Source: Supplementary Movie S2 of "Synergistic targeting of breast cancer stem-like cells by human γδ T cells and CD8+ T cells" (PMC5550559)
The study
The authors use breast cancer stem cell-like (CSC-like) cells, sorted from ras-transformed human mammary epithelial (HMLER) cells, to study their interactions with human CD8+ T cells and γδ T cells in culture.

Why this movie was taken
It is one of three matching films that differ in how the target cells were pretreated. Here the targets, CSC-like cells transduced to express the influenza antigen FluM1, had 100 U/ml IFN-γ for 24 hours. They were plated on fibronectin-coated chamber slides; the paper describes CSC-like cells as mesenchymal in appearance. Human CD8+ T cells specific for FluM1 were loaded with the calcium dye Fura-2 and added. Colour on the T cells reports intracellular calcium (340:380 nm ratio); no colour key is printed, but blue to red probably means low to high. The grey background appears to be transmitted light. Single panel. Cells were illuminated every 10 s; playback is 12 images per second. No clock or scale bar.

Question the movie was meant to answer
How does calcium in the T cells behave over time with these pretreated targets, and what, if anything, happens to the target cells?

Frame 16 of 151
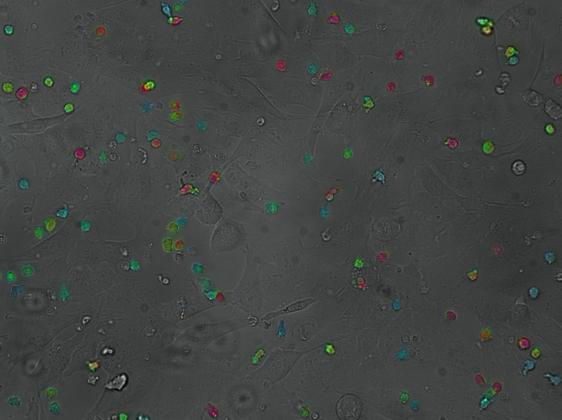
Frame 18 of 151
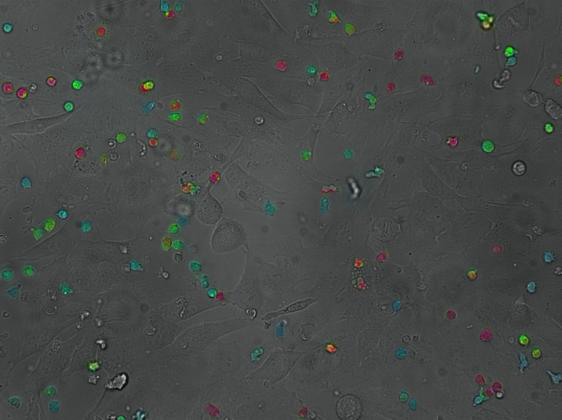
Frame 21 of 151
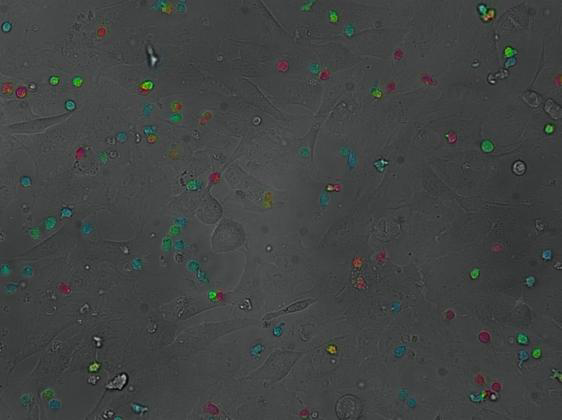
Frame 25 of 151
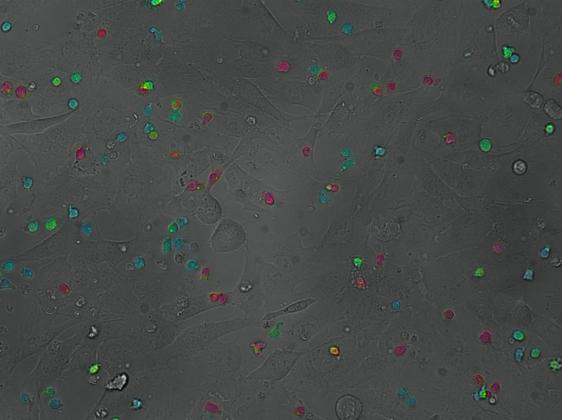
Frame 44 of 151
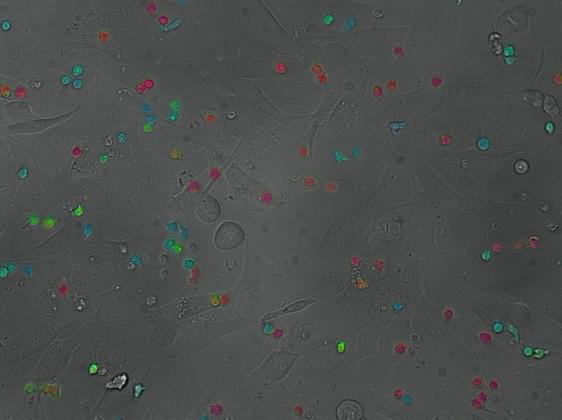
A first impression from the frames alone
A granular target stays spread for minutes under one T cell and coarsens only after a second T cell fires. Seen: one T cell turns high at about frame 16 and stays high. Dark granules are visible in this target by about frames 18-25, but it remains spread to about frame 82. A second T cell at its edge turns high around frames 86-91, and the target then becomes coarse and draws in (frames 95-129). Established: sublethal hits from several cytotoxic T cells can add up. Inference: the first T cell may have caused sublethal damage and the second taken the target past a threshold. The granules may also predate attack, which would make this target stressed from the start.

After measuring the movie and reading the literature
Second T cell probably not the trigger
In one filmed tumour cell, breakdown seems to have begun slightly before a second killer T cell at its edge signalled, and one neighbouring tumour cell broke down with only one visible T cell attached, so the second signal need not be what set off the breakdown.

What cannot be tested comes first. These films show T-cell calcium and target shape only, so who delivered lethal damage is unknown, and the sequence rests on one target.

The actors are real. A T cell on the upper left of a granular target turns high in calcium at frames 14-15 and stays so for most of the film; a second at the right edge turns at 86. The target stays spread between, then becomes coarse and draws in.

The claimed order, coarsening only after the second signal, is doubtful. Frame by frame, granules spread along the right and lower edges at 80-85, while the second T cell is still teal. Texture crosses its baseline before 86 in 192 of 192 overlapping boxes, and in 167 of 192 after bright drifting debris is masked. Against this, one in ten lawn boxes passes the same test, and the masked rise (1.10) lies inside lawn variation (95th percentile 1.14). In a tight masked box the climb is faster after frame 86 than before. An early start is therefore likely rather than proven, and acceleration by the second cell remains open. That cell was also no newcomer: it sat there at frame 1, blurred, orange to green, and may have signalled then.

Is a second T cell needed? One neighbour with a single visible attached T cell, red from frame 3-4, became granular from about 48 and collapsed by 84-90, with other red cells well away. That is one of one clean case; its delay, about 44 frames, is shorter than the index delay of 64-69 (about 11 minutes). A central target looked similar, but a wider view shows a second red T cell on an adjoining process, so it is not counted. Another target with two red T cells by frame 25 waited until about 122-129. Three targets in the control and gamma-delta films, viewed by eye, broke down among groups of T cells without a clear stall and release.

The best reading, at about even odds, is delayed death already under way after the first contact, with the second signal coincident or accelerating. The threshold-trigger reading keeps about 0.15.

The source paper reports persistent calcium and killing, and its Figure 5e stills show three T cells firing around a dying target, without per-target timing. Additive killing by several T cells was published with direct target-calcium recording and modelled. Beyond that, this film adds one anecdote.

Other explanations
1) Additive sublethal hits, T2 at frame 86 as the threshold trigger (first reader): about 0.15. For: peak texture and drawing-in follow 86; masked early rise not secure. Against: onset mostly before 86; granules visible at 80-85; a single visible T cell sufficed in 1 of 1 clean case.
2) Additive damage with T2 contributing early or accelerating, not triggering: about 0.2. For: T2 in place and orange-green at frames 1-12; faster masked rise after 86 in one box. Against: nothing decisive; untestable here.
3) Target stressed before attack as the main cause: about 0.1. For: some granules in frames 1-2. Against: texture low in 1-14, higher after T1 fires; early frames differ in focus and brightness.
4) The collapse is an imaging artefact: under 0.05. The EARLY ONSET alone being debris or noise is more possible, perhaps 0.2, and overlaps rivals 1 and 2.

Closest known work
Nearest: PMC8410835 (opened, passages), additive cytotoxicity, Nat Commun 2021. Same: several CTL per solid-tumour target, delay before death, sublethal hits adding up; >90% of B16F10 kills preceded by 2-9 CTL encounters. Differs: they record target calcium (perforin) events and their lag is 1.8 +/- 1.5 h (they quote <5-25 min for leukocyte targets); here only T-cell calcium and morphology, lag 7-15 min. PMC7386628 (opened, passages): simulations of multiple hitting with delayed onset. PMC7681101 (search excerpt only): several CTLs on one tumour cell in liver. Left as new: nothing beyond one anecdotal target.

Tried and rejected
First candidate at x 187, y 180 rejected: several T cells, frames do not match. Thresholded area/width was too noisy to time drawing-in. Bottom-right target dropped: contact time unclear and the hue box followed another cell. Centre target dropped as a single-T-cell case after a wider view. The a check target had two red T cells by frame 25 yet collapsed only near 122-129, so two T cells did not mean quick death there (1 target). Four-box onset test extended to 192 boxes with lawn false-positive rate; this weakened the debris-masked result and the probability was lowered from 0.65 to 0.5.

